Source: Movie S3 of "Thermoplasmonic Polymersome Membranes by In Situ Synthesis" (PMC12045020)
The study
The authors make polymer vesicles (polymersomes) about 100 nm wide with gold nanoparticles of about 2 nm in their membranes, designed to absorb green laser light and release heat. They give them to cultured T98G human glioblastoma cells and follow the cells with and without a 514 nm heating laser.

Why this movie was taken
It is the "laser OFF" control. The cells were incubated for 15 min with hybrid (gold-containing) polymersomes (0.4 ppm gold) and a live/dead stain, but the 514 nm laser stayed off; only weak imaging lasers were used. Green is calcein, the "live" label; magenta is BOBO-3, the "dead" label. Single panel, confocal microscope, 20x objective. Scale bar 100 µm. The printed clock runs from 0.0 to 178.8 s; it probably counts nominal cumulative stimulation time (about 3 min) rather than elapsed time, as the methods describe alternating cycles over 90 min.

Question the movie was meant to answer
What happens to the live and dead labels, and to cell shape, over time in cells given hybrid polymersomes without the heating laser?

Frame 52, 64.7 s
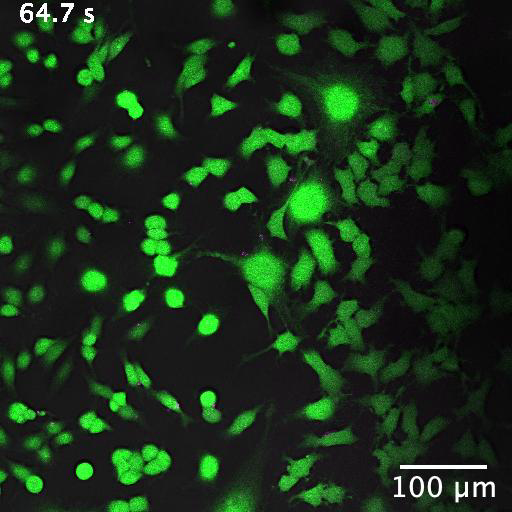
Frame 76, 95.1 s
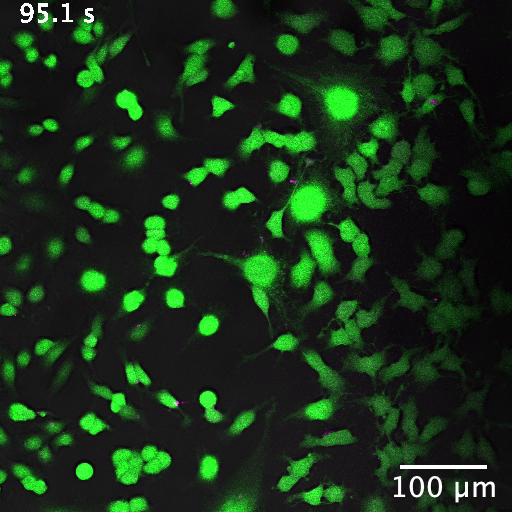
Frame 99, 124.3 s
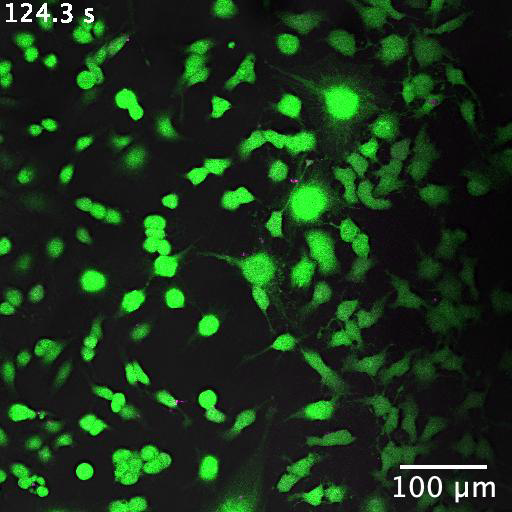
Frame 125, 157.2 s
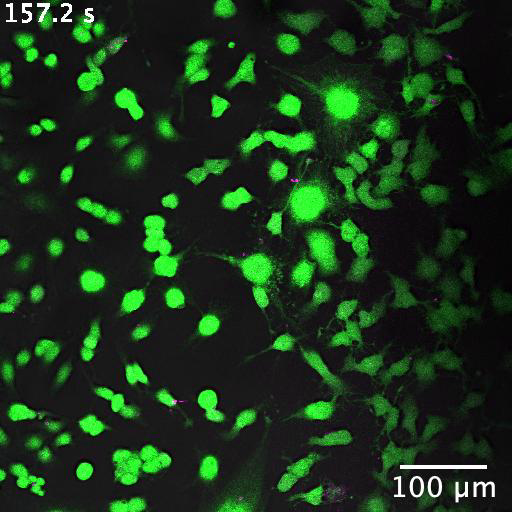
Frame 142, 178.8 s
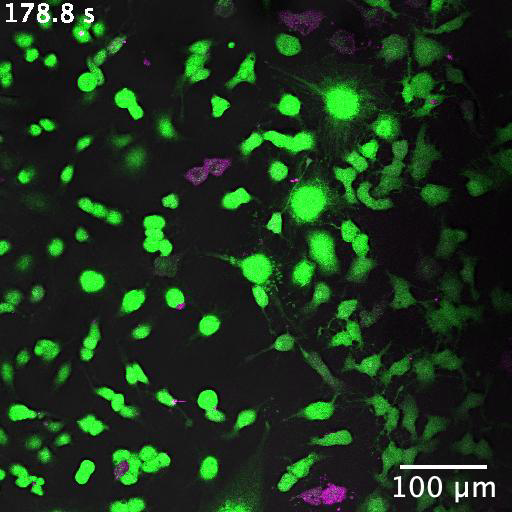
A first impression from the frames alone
Two joined cells lose calcein together and take up BOBO-3 together. Frames show: both cells stay bright until about frame 117, dim in step through frames 121-129, then both gain BOBO-3 by frames 133-142. The notes measured the half-loss times within about one clock second. Nearby cells stay bright. Established: sister cells can share a cytoplasmic bridge, and gap junctions pass calcein-sized molecules. Inference: one leak may have drained both cells, or a death signal may have passed between them. Shared stress is also possible, but the sequential failure of the bottom pair shows that contact alone does not impose synchrony.

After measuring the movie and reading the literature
Two joined cells leak and die nearly together
In a movie of tumour cells given gold-loaded vesicles but no heating laser, one pair of cells joined by a neck lost the live dye about half a minute apart in a ten-minute leak and then both took up the death dye, but the movie cannot tell whether they shared cytoplasm or were simply matched neighbours.

What the movie cannot test comes first: dye exchange between the cells, the effect of a gap-junction blocker, and whether the two are sisters. The timing is seen; the mechanism is not.

Most cells in this laser-off control stay alive; 10 or 12 of 133 objects lose the live dye, depending on the background setting. One pair looks like a single body with a waist from the first frame. Both lobes dim from about frames 113-117 along nearly the same curve and reach half brightness 0.6 to 1.1 frames apart, the right lobe first. The right lobe's dead dye also overtakes green about two frames earlier. The adjacent cell stays bright. The clock counts equivalent laser exposure and the run lasted 90 minutes, so the lag is about 22-42 seconds within a leak of about ten minutes. They are close, but not simultaneous.

A shared cytoplasm would explain the filled neck and matched onset. But the right/left ratio falls from about 0.95 to 0.75 late in the leak, with a small step at the junction. Two matched neighbours leaking separately explain that at least as well.

Contact alone does not impose synchrony. Of 5 touching pairs in this movie with a dying cell, 1 was nearly synchronous, 1 was about 9 frames apart, and 3 had only one death. In the laser-on movie, touching cells died closer in time than shuffled cells (median lag 5.9 against 13.5-15.4 frames, p=0.002-0.007, 17 pairs). Very short lags were only borderline: 3 of 17, p=0.034-0.050 by shuffling and p=0.11 against near non-touching pairs. Touching lags also reached 41.6 frames, and some distant cells matched just as closely. The pristine-polymersome movie had 1 dying object of 88, and it touched no segmented neighbour, so it tests nothing here.

I favour matched neighbours (about 50%), then shared cytoplasm (28%), chance (14%) and contact signalling (8%). These weights are judgement.

The paper prints the pair as magenta in Figure 4E and reports 13% laser-off mortality, but does not discuss paired timing in the passages read; Figures S17-S19 do not show it. The nearest paper I opened reports correlated sister deaths in leukaemia cells. What is left is one further example, without a known cause. Bleaching one lobe and watching for refilling, and tracking pairs from division, would separate the leading explanations.

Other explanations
(1) One continuous cytoplasm (open division bridge or one two-lobed cell); about 28%. For: neck about 4-10 pixels (5-11 µm) wide, green while the lobes are green, same slow onset; two dark nucleus-like areas at the end. Against: ratio falls to 0.75; small step at the junction at frames 126-128 (0.57 to 0.49). Blur or overlap could also fill the neck. Needed test, bleaching one lobe, cannot be run.
(2) Gap junctions or a contact-passed death signal; about 8%. For: S2 touching cells die closer in time than shuffled cells. Against as a general rule: lag of about 9 frames in the bottom pair, 3 of 5 S3 touching pairs with one survivor, S2 touching lags up to 41.6 frames. Blocker test cannot be run.
(3) Chance; about 14%. 3 of 45 pairs of dying S3 objects had lags of 0.8 frame or less, wherever they were. The best-matching S2 curves came from cells about 277 pixels apart. S2 enrichment of lags of 1.2 frames or less is borderline: 3 of 17 against 6 of 106 near pairs, p=0.11; 3 against 0.69-0.83 expected on shuffling, p=0.034-0.050. The 1.2-frame cut was chosen after seeing the lags.
(4) Focus, bleaching or display artefact; below 2%: neighbours stay bright while magenta rises.

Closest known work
Nearest: PMC6303304 (opened, passages): times to death of sister leukaemia cells correlate (r=0.54) after vincristine. Same: matched death times in paired cells. Differs: known lineage, another drug and cell type, no dye-leak curves or joined neck. Left as new: one neck-joined T98G pair with gold polymersomes, with closely matched leak curves; no new principle.
PMC11947162 (opened, passages): ferroptosis spreads through close membranes; induced in chosen cells, then passes on. 
PMC3599431 (opened, passages): calcein passes connexin26 channels; feasibility only. 
PMC13743039 (abstract only): unresolved DNA bridges form stable cytoplasmic bridges between worm sister cells. 
PMC6039982 (abstract only): lineage correlations in toxin-exposed A549 cells.

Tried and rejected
Saturation as the cause: rejected, unsaturated pixels keep the lag near 1 frame. Focus or bleaching: rejected by the stable neighbour. Gradient towards one leak site: not found; profiles are nearly flat within each lobe with a small step between them, not decisive. Curve similarity as proof of coupling: rejected, distant S2 cells match as well. Oversegmented S2 cell 75-76 was removed, and small objects dropped. S4 as a negative control for synchrony: it has only 1 dying object, so its zero is uninformative. The lag measure recovers known spread in S2, 0.2 to 41.6 frames.

